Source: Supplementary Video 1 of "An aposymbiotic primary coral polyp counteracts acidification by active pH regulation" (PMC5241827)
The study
The authors image pH in live primary polyps of the coral Acropora digitifera without symbiotic algae, settled on glass-based dishes with the peptide Hym-248. They look at the subcalicoblastic medium (SCM), the extracellular calcifying fluid between tissue and skeleton (here, tissue and glass), in normal and in acidified seawater.

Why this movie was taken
It is the long baseline recording in seawater adjusted to pH 8.1, with no acid added. One polyp is seen from below by confocal microscopy (10× objective), kept in 1 mM HPTS, a ratiometric pH dye that does not enter cells. Pseudocolour gives pH on the total scale, from yellow-green (8.0) through orange (8.5) to red (9.0). Black regions are coral tissue; the paper identifies the coloured pockets within it as SCM. Images were taken every 1 min for 12 h, about 14 to 26 h after metamorphosis; the printed clock starts at 0. About half the file's frames are repeats. Scale bar 100 µm.

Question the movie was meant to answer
What is the pH in the SCM compared with the surrounding seawater, and how do the SCM and the polyp change over time during early development?

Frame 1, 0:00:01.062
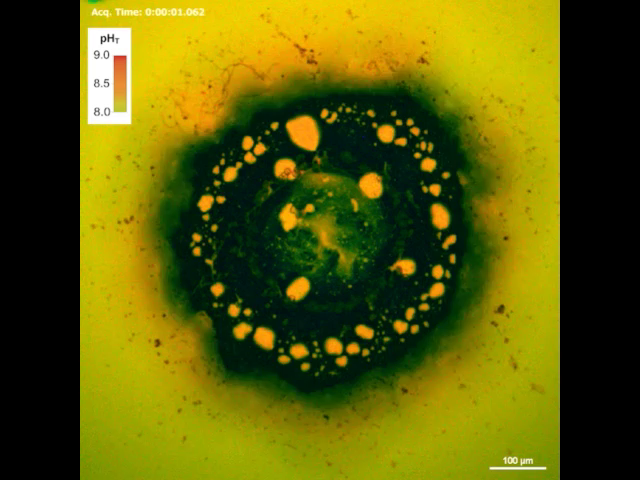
The calicoblastic ectoderm, the polyp's basal cell layer, faces us through the glass and encloses pockets of subcalicoblastic medium (SCM), the fluid in which it will build its skeleton. HPTS stays out of cells, so tissue is dark and extracellular fluid reports pH. Dye in the pockets means they exchange with seawater, probably through paracellular routes, as tracer work in other corals suggests. In the standard model, calicoblastic cells pump Ca²⁺ in and H⁺ out and supply inorganic carbon; the higher pH shifts bicarbonate toward carbonate and favours aragonite. This baseline asks whether the polyp holds SCM pH above seawater and how the pockets change as it develops.

About 14 h after metamorphosis, the polyp already maintains that difference: its pockets read roughly 8.3–8.4, against about 8.1 in open seawater. Dozens of small, separate pockets, and the largest one, ring the base near its margin, with five medium-sized ones further in, so the fluid is not yet one continuous layer. Small dark outlines in some inner pockets may be early crystals. The faint central signal could be SCM or gastrovascular fluid. The apparently raised pH just outside the polyp needs caution, since exported protons should lower it and dim signal near tissue can distort the ratio.

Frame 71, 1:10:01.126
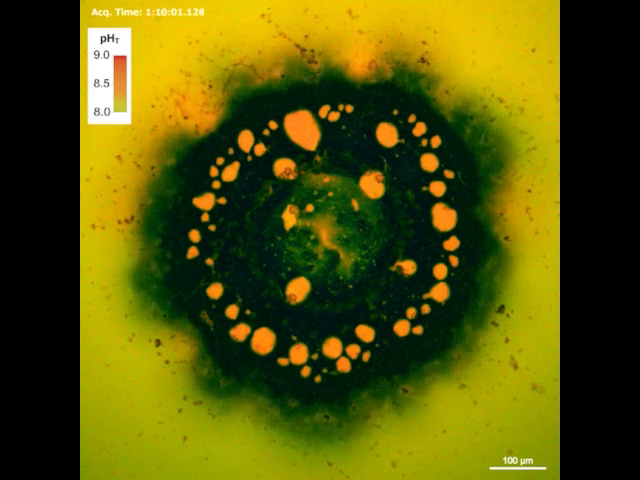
The calicoblastic layer is enlarging its SCM over these 70 minutes: the total fluid area against the glass grows by about 40%, from roughly 24,000 to 33,000 µm². Most of this is swelling of existing pockets rather than fusion, since the number of clearly resolved pockets barely falls, although many of the very finest fade from the ring. One large marginal pocket becomes lobed, as a merger might make it. Ion transport may draw water in beneath the cells, while the smallest pockets could close as cells press onto the glass. Growth is not universal: an inner pocket beside the central region shrinks, so the cells seem to reshape each space locally.

The pockets stay clearly above seawater pH and read slightly higher, about 8.4–8.6, so the cells hold the gradient while the fluid spaces expand. Dark outlines become more distinct in two inner pockets, strengthening the case for crystals, though they could have moved into focus.

The surrounding tissue spreads, draws in slightly and spreads again into lobes, probably by muscular contraction and relaxation, while most pockets keep their places. The raised-pH halo shifts with this margin, so it still needs caution.

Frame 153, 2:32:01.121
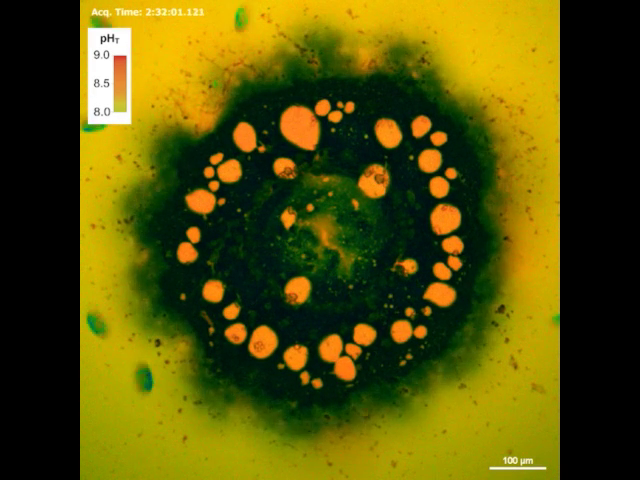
Calcification is probably now under way in the marginal pockets as well as the inner ones. Compact dark outlines appear in several marginal pockets, while those in the enlarging inner pocket become bigger and more numerous. Their growth in place over more than an hour makes drift into focus a weaker explanation and crystals a stronger one, although this dye cannot identify aragonite. Precipitation from bicarbonate releases H⁺, so pockets that stay near pH 8.5 imply that the calicoblastic cells keep removing it. A few pockets read lower partway through and then recover while neighbours stay steady, perhaps because each is regulated separately.

The calicoblastic layer keeps consolidating its SCM: marginal pockets swell and round up as small satellites beside them vanish, probably by fusion or closure. Some touching pockets remain separate, presumably divided by thin cell partitions, while one inner pocket near the centre still shrinks.

The polyp's margin again contracts and relaxes without displacing the pockets much. The dye-excluding ovals outside are probably ciliates swimming past.

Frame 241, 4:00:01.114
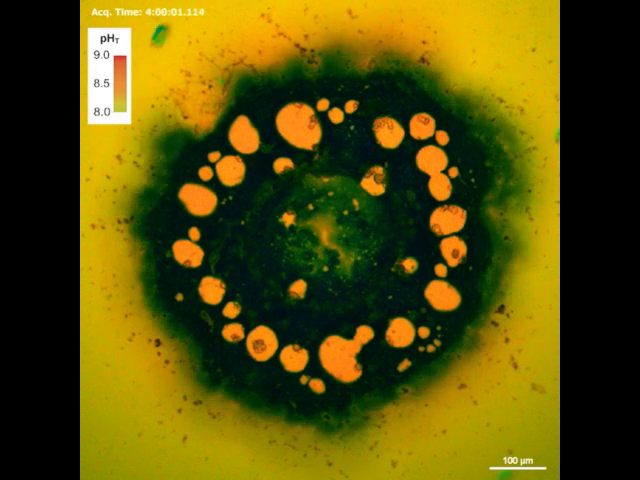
The calicoblastic layer is now joining marginal SCM pockets, which directly supports the fusion proposed earlier, while the total fluid area keeps growing to about 55,000 µm². Two touching pockets open into a dumbbell by about 3:00 and round into an oval by 3:16. A small pocket beside it then opens into that cavity and becomes the neck that links it to a third pocket by about 3:32. Another marginal pair joins at a narrow waist by 4:00. The thin tissue partitions probably retract or rupture, and cortical tension or fluid pressure then smooths the cavity.

The inner pockets mostly contract, including the one that had been enlarging, so its growth was temporary. Its dark bodies stay put as tissue closes around them, strengthening the case for crystals fixed to the glass. Similar outlines multiply or enlarge in many marginal pockets.

Nearly all pockets drop in pH together between about 2:34 and 2:50, the large ones from near 8.6 to 8.4, and then stay around 8.4 until a small rise near 4:00. Seawater changes much less, so the whole layer may briefly export less H⁺ or lose more through precipitation or leak, though ratio drift could contribute. Fusion comes afterwards and brings no further lasting drop.

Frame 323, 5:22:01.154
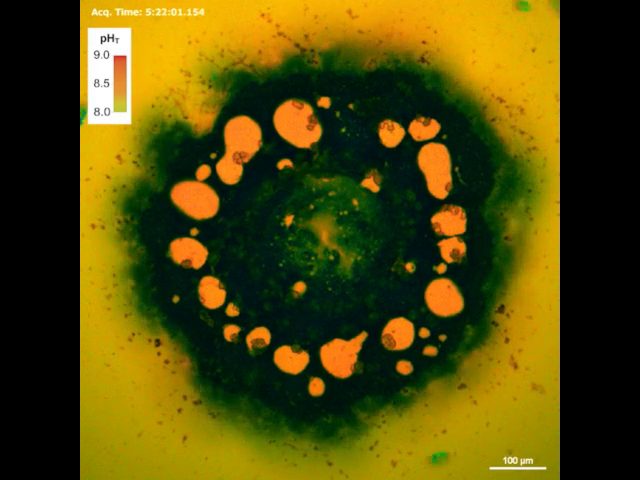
The calicoblastic layer passes a turning point: its SCM area peaks near 58,000 µm² at about 4:42 and falls by roughly a tenth by 5:22, even as marginal pockets keep merging. The pair that had joined at a waist by 4:00 opens broadly and is still peanut-shaped at 5:22. Another pair swells into contact by about 4:28, opens between 4:40 and 4:56, and still has a neck at 5:22. A dark cluster enlarges at that junction; if it is crystal fixed to the glass, it may hold the tissue edge and slow rounding.

The loss comes from marginal pockets as well as inner ones. One marginal pocket loses more than half its area around 5:00. The recently joined third pocket narrows to a pointed tail, perhaps emptying into the larger cavity, and small satellites vanish. Tissue closes around dark bodies that stay put in both inner and marginal pockets, probably pressing the cells onto or beside young crystals.

Several of these bodies grow or multiply while the SCM reading rises from about 8.45 to 8.55–8.6, so the cells apparently more than match any H⁺ released by precipitation. Seawater also reads very slightly higher, so some of the rise may be ratio drift.

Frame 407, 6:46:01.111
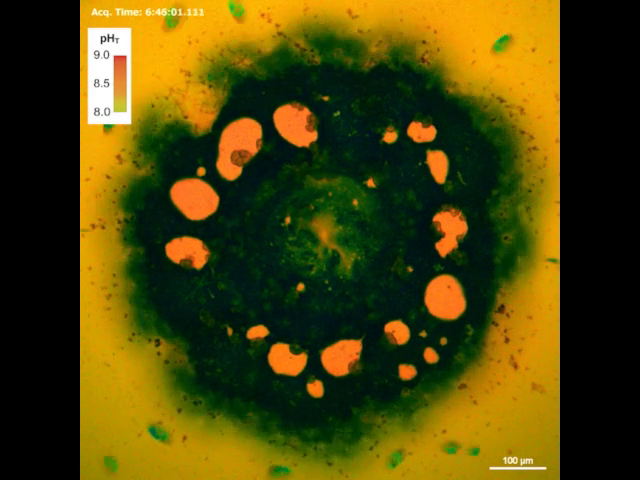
The calicoblastic layer is now closing SCM spaces faster than it enlarges them, and the total area falls by about a fifth. One sizeable marginal pocket collapses between 5:22 and 5:50 and is gone by 6:04, without visibly opening into a neighbour. The long fused pocket holds until 5:50, loses about 60% of its area by 6:18, then nearly stabilises. Yet a few large marginal pockets keep swelling, so the balance differs from place to place. Fluid probably leaves along paracellular routes or beneath the tissue as cells settle onto the glass, though it could also shift upward, out of the focal plane. Most inner pockets shrink or vanish too.

Advancing tissue edges leave dark bodies outside the fluid or embedded at its border, consistent with crystals being covered by tissue; in another coral, crystals lie both at the edges of lifted calicoblastic epithelium and under closely attached tissue (PMC3103511). Two shrinking neighbours still join by about 6:32, so fusion does not require swelling; their partition may have given way as the tissue around them was remodelled.

The remaining SCM reads higher, climbing to about 8.7, so regulation survives large changes in pocket size. Seawater also creeps up to about 8.25, so part of this rise may be drift in the ratio.

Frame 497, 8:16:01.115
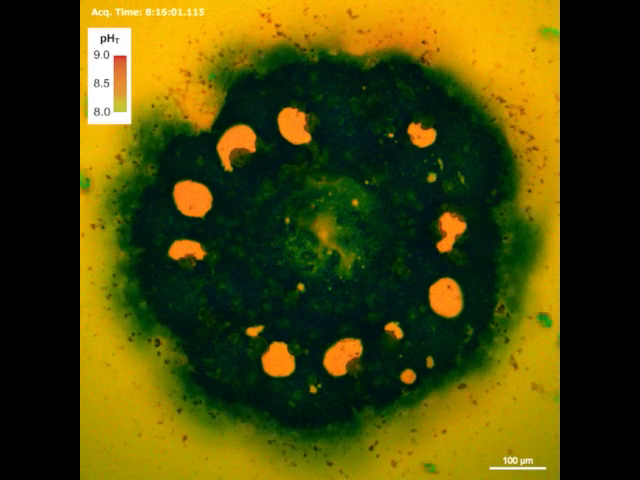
The calicoblastic layer keeps closing its SCM spaces, now in most pockets, and the total area falls by more than a third. The elongated marginal pocket roughly halves between 7:00 and 7:12 and shrinks to scattered remnants by about 8:00. The large fused pocket changes little until about 7:25, then loses nearly 40% by 8:00. A clear pocket beside it swells until about 7:14 before it shrinks, and two others keep their area. I see no new fusion, so merging has given way to closure as cells probably settle onto the glass and fluid leaves or moves above the focal plane.

The dark bodies stay put while the fluid recedes. In the fused pocket, tissue reaches the dark cluster and leaves a crescent of SCM with a thin tail around it. The cluster also grows slightly, so it probably acts as a fixed crystal that shapes the advancing tissue edge. Tiny new specks in two clear pockets may be fresh nucleation.

SCM pH falls from about 8.7 to about 8.4–8.5 across the pockets but stays above seawater, whose reading falls only from about 8.25 to 8.2. H⁺ removal may lag behind precipitation or leak as the spaces close, although dye or ratio drift could account for part of this. The lower readings in the smallest remnants are less reliable, because nearby tissue dims their signal.

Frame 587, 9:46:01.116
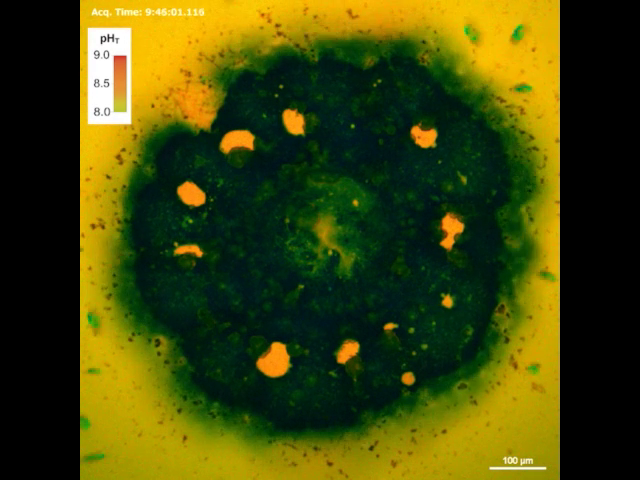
The calicoblastic layer keeps closing its SCM pockets, and several now lose fluid in abrupt steps. Two neighbouring marginal pockets drop together between about 8:32 and 8:46, one by half and the other by about a third. The first then shrinks slowly until it collapses to a remnant between 9:16 and 9:32. A clear pocket on the opposite side swells slightly until 8:46, then loses over a third of its area by 9:00. The crescent beside the dark cluster holds until about 9:38, then loses about 40% by 9:48, while one pocket keeps nearly all its area. This argues against a single squeeze of the whole base, although the cluster of drops around 8:32–9:00 could reflect a local or spreading contraction. Otherwise each patch of cells may lose adhesion or seal, or shift its balance of fluid transport, on its own.

The advancing tissue leaves traces of fluid behind. The crescent's tail pinches into beads that mostly fade by 9:32, and faint speckles appear beside the half-emptied pocket, probably fluid trapped under or between cells. Tissue covers more of the fixed dark bodies, leaving caps of SCM against their edges.

The larger pockets stay near pH 8.4, above seawater, so losing fluid does not abolish the gradient.

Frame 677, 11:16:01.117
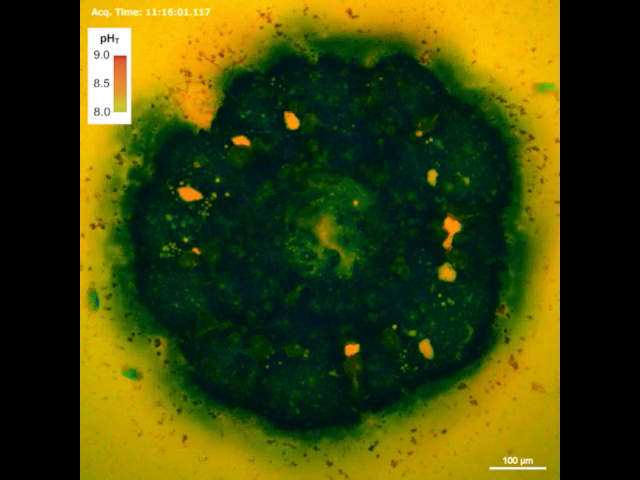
The calicoblastic layer is now opening new SCM pockets while old ones close, so the closure I described is part of a turnover rather than one-way loss; total fluid area levels off near 5,000 µm² after about 10:40. Three pockets appear on one flank, faintly from about 10:16–10:32 and clearly by 10:46, and keep growing; one opens where an elongated pocket had closed. A fourth swells on the opposite side from 10:16 to 11:00, then is almost gone by 11:16. Cells probably lift off the glass locally as fluid enters.

Beside that fourth pocket, an older one pulses: it shrinks by about half within minutes near 10:02, 10:30 and 10:58 and refills between. Related work in this species saw small SCM pockets contract and recover within an hour and proposed that this moves fluid (PMC5627507).

The new pockets first read at or below seawater and then rise slightly as they enlarge, to about 8.25–8.3. Calicoblastic cells may be alkalinising fresh fluid, although thin films beneath tissue would also read low at first.

The largest pocket hardly changes until about 10:26, then collapses by 10:34 to a pale remnant reading about 8.2 and later disappears. It may have leaked or thinned; caps of similar size to the new pockets, beside fixed dark bodies, still read near 8.4, so small area alone does not explain the drop.

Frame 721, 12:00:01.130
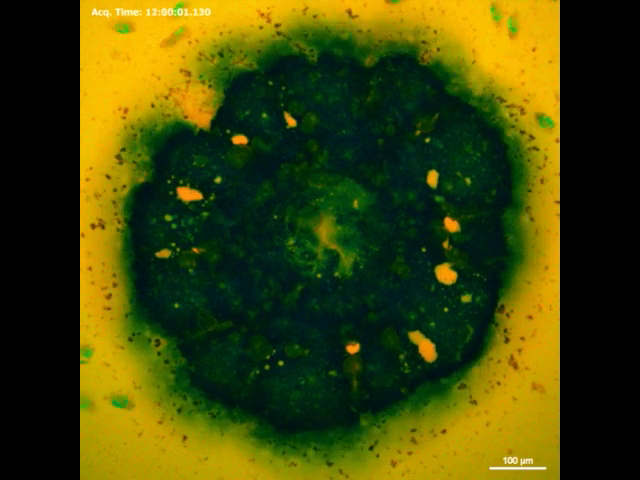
The calicoblastic layer keeps turning over its SCM, and opening and merging now match or slightly exceed closure. On the flank where new pockets appeared, one pocket keeps growing. Another swells while a small neighbour enlarges beside it, and the two join between about 11:44 and 12:00, so fusion has resumed. The reverse happens nearby: a dumbbell-shaped pocket thins at its neck and splits by 12:00 as cells probably settle onto the glass. On the opposite flank, the pulsing pocket drops again by about half near 11:30, reaches its minimum around 11:42 and then refills. The sudden loss and slow recovery, repeated about every 30 minutes, suggest local contraction or leakage followed by renewed fluid entry.

The specks I read as trapped fluid can apparently also seed pockets: beside one dark body, a small pocket grows from about 11:38 among clustered specks that become sparser.

The growing pockets read slightly higher as they enlarge, about 8.3 by 12:00, which again suggests alkalinisation, while caps beside dark bodies stay near 8.4. Seawater reads about 8.2, so the difference is now small. Across the 12 hours the polyp keeps SCM pH above seawater in sizeable pockets, but not at one fixed level, while continually remodelling the fluid spaces around probable crystals.

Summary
The calicoblastic ectoderm encloses pockets of subcalicoblastic medium (SCM) against the glass and keeps their pH above seawater, probably by exporting H⁺. At 0:00 dozens of pockets lie around the polyp's base. Their total area more than doubles, from about 24,000 to 58,000 µm² at about 4:42, mostly by swelling, as small pockets vanish and marginal ones fuse from about 3:00. Dark bodies, probable crystals, become prominent by 2:32, and inner pockets shrink from about 3:15. Closure then dominates until about 10:40: pockets contract or collapse, often in steps, and tissue covers fixed dark bodies. About 5,000 µm² remains, and the layer now also opens new pockets, which grow, merge or close again. Meanwhile the polyp's dark base widens from roughly 600 to 740 µm, mostly before 9:00, despite brief withdrawals of its margin. Precipitation should release H⁺, so the persistent pH difference suggests continuing removal, although neither pumping nor mineral is identified here.

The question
The movie answers this partly. SCM pH is higher than seawater pH in sizeable pockets throughout, but the level changes. On the printed scale SCM averages about 8.3–8.4 at 0:00, near 8.55 around 2:00, 8.4 at 2:50, 8.7 at 6:40 and 8.3–8.4 at the end; seawater goes from about 8.1 to 8.25 at 6:40 and 8.2 at 12:00. The apparent difference is therefore about 0.2 at first, widens to about 0.45 and narrows to 0.1–0.2. Seawater moves in the same direction for much of the time, so ratio drift may share in this, and readings from the strong SCM signal are approximate. SCM area expands for almost 5 h and then contracts by about 90%. In the same species under calcein, SCM areas were replaced with crystals between 21 and 48 h (PMC5627507); here dark bodies fill only part of the lost area and tissue visibly covers much of the rest. Projected area cannot give fluid volume, and one polyp cannot separate normal development from effects of repeated illumination.

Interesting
1. *Pockets empty in steps and one pulses.* Some neighbours drop together, others hold, and one pocket repeatedly halves within minutes and refills, about every 30 minutes from 10:00. Small groups of cells may control contraction, sealing and fluid transport. I am confident of the pulses, less so of the mechanism. Three-dimensional imaging with membrane and junction markers, plus contraction and transport inhibitors, could test it, with less frequent illumination as a control.

2. *New pockets start at lower pH.* They begin near or below the seawater reading and rise to only about 8.3, while similar-sized caps beside dark bodies read near 8.4. Cells may be alkalinising newly admitted seawater. I am moderately unsure, because thin films could bias the ratio. Timed dye pulses, depth-resolved ratios and H⁺-transport inhibitors would separate these.

3. *Probable crystals shape tissue.* Dark bodies stay fixed while receding fluid leaves crescents and caps at their edges, and faint outlines persist under tissue at 12:00. They may pin the cells and retain fluid for growth. I am fairly sure of the association; polarised light, Raman spectroscopy and calcein pulses could identify mineral and where it grows.

